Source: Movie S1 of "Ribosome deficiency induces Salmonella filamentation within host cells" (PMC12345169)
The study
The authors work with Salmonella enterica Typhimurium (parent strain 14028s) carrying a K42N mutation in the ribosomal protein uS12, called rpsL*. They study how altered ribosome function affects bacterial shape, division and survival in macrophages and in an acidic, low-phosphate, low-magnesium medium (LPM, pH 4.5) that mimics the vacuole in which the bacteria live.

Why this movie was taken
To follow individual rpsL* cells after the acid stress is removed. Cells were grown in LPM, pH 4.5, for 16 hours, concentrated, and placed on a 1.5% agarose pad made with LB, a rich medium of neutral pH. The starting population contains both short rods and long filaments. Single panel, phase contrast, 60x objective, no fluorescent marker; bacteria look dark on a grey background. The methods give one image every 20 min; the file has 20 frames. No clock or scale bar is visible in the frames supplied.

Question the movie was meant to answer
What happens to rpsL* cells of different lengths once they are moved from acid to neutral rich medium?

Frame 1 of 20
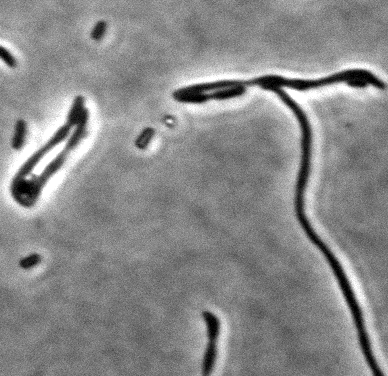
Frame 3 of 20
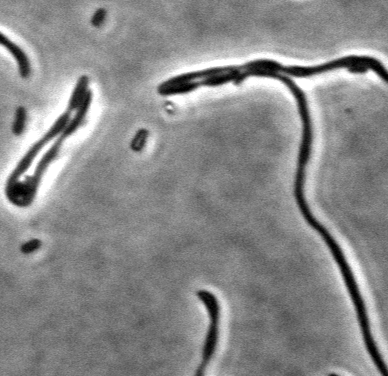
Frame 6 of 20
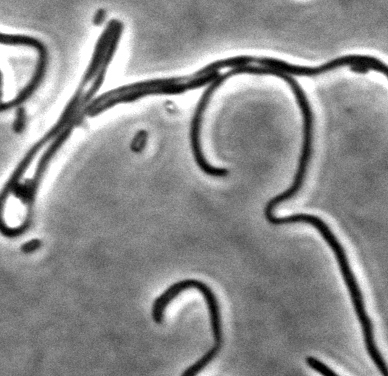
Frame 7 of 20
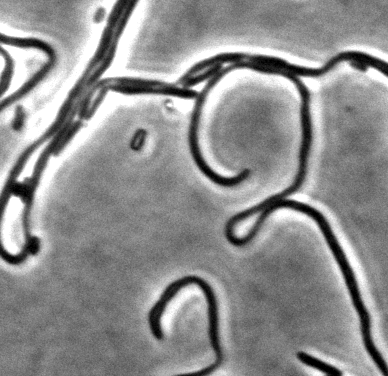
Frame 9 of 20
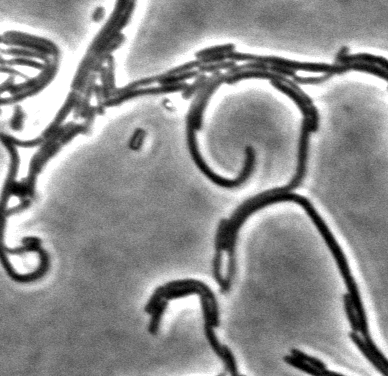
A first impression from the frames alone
Short rods never regrow, and look less dense than filaments already at the start. Seen: every filament with a traceable stretch elongates by about 100 min, while no followable short rod lengthens. The rod in open agar stays about the same size for all 20 frames. It has a pale centre and dark outline from the first frame, whereas filaments are evenly phase-dark. Known: loss of phase density often goes with damaged or dead cytoplasm. Inference: these rods may have died or become deeply dormant in acid before transfer, so filamentation would mark the survivors. This inverts the usual view that filaments are the damaged cells. Only about four rods are visible.

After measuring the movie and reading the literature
Short cells stay inert while filaments regrow
After acid stress ends, long Salmonella filaments resume growth while none of four separate short cells was seen to grow for as long as each could be followed, which the authors already report together with a death stain showing that most short cells were killed in the acid.

Two tests this finding needs cannot be run on the movie: a viability dye on the filmed rods, and the parent strain alongside. What can be measured is growth and optical density of four isolated short rods in one field.

None of the four lengthened while measurable, but only rod B is measurable through all 20 frames. It starts at 25.0 pixels (about 3.2 um) and ends at 21.8. Rods A, C and D have clean outlines for only 4 to 6 frames; C stays visible beside a filament, and D disappears into the colony. The same thresholding sees growth where it exists: the hook-shaped filament rises from 725 to 1965 pixels in seven frames.

The optical claim is partly right. All four rods have lower core contrast than the median filament site in both of the first two frames. Against filament sites of similar width (median 0.87, range 0.72-0.94 in frame 1), A (0.71), B (0.48) and D (0.72) are at or below the range and C (0.79) is inside it. This strengthened the claim against my first reading. However, the sites come from two filaments, and halo and end effects remain. The pale centre with dark outline is seen in only one of four rods at the start, B, and could partly be a nucleoid.

Filaments are not uniformly safe: one loop fades to a ghost at frames 11-12, which I infer is local lysis.

The interpretation, that short rods mostly died in acid and filaments are the survivors, is supported by the paper's own experiment more than by the movie. Figure 8A is this field, with arrows on three of these four rods, and the text says short cells failed to divide. Figure 8B stains 50 cells of the pre-transfer culture: cells below about 6 um are strongly propidium-iodide positive and longer cells nearly dark. The authors conclude that short cells were mostly killed and that filamentation helps survival.

Why is untested. Cells that died early may be short because they stopped growing. Lengths in this culture form a continuum (Fig 3B) and growth has stopped well before sampling (Fig S7), neither of which orders death and elongation. Some rods may be alive but dormant, as known after ampicillin. In uropathogenic E. coli, the closest other paper I opened, the longest filaments are most often dead, and translucent filaments do not extend, so length is not generally protective.

Verdict: real in four rods, already reported and plotted by the authors. What is left, modestly paler rods and one collapsing loop, is too few to build on.

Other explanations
1. Dormant or long-lag rods, about 0.12. For: three rods are evenly dark; live non-growing E. coli cells in LB are known after ampicillin (PMC5738893). Against: strong PI in short cells. The movie ends at about 380 min.

2. Survivorship rather than protection (cells that died early in acid could not elongate). This rivals the authors' causal claim, not the dead-rod reading; I cannot rank it against protection. The rpsL* culture stops gaining optical density at about 8-10 h, before the 16 h sample (Fig S7), which does not order death and elongation.

3. B's pale centre as nucleoid or optics, about 0.4. For: nucleoids have low refractive index (PMC11205073). Against: B fades over time and all four rods are paler than the filament median.

4. Lower rod contrast from short length, halo or focus alone, about 0.3. For: four rods, sites from two filaments. Against: width matching strengthens the difference rather than removing it.

5. Unseen regrowth, about 0.05 for A-D (D after frame 10 and A late are not followable). Short cells inside initial clumps cannot be judged; a growing upper-left cell runs off the frame, so its length is unknown.

6. Drift or splicing, below 0.02: the shift at frame 3 was tracked; no frame repeats.

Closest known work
PMC12345169 (source; opened): the same field, the same claim, and PI support. Left as new: only the lower phase contrast of four rods and one collapsing filament loop.

PMC9233674 (opened, passages): uropathogenic E. coli filaments on LB agarose. Same: time-lapse regrowth and live/dead staining. Differs: among filaments (at least 8 um) the dead ones were LONGER (mean 123 um, viable 56 um), translucent and non-extending; some growing filaments lysed. It already links translucency to non-growth and reports filament lysis.

PMC5738893 (opened, passages): non-growing live and dead-unlysed E. coli after ampicillin, separated by stain. Differs: antibiotic, no acid.

PMC12607569 (opened, passages): E. coli elongates about tenfold at pH 4.2 without dividing; no length-resolved death in the passages read.

PMC11205073 (opened, passages): nucleoid low refractive index.

PMC6482146 (not opened; abstract): PI can underestimate viability.

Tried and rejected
My first reading, that A, C and D simply match healthy filament, was narrowed: it compared rods with thinner filament sites. Width matching shows A, B and D at or below the filament range. Whole-cell mean contrast was rejected (edge pixels). Automatic sizes of A after frame 5, C after frame 6 and D after frame 4 were rejected (halo or contact). Total dark area over time was not used, since background texture passes the threshold.

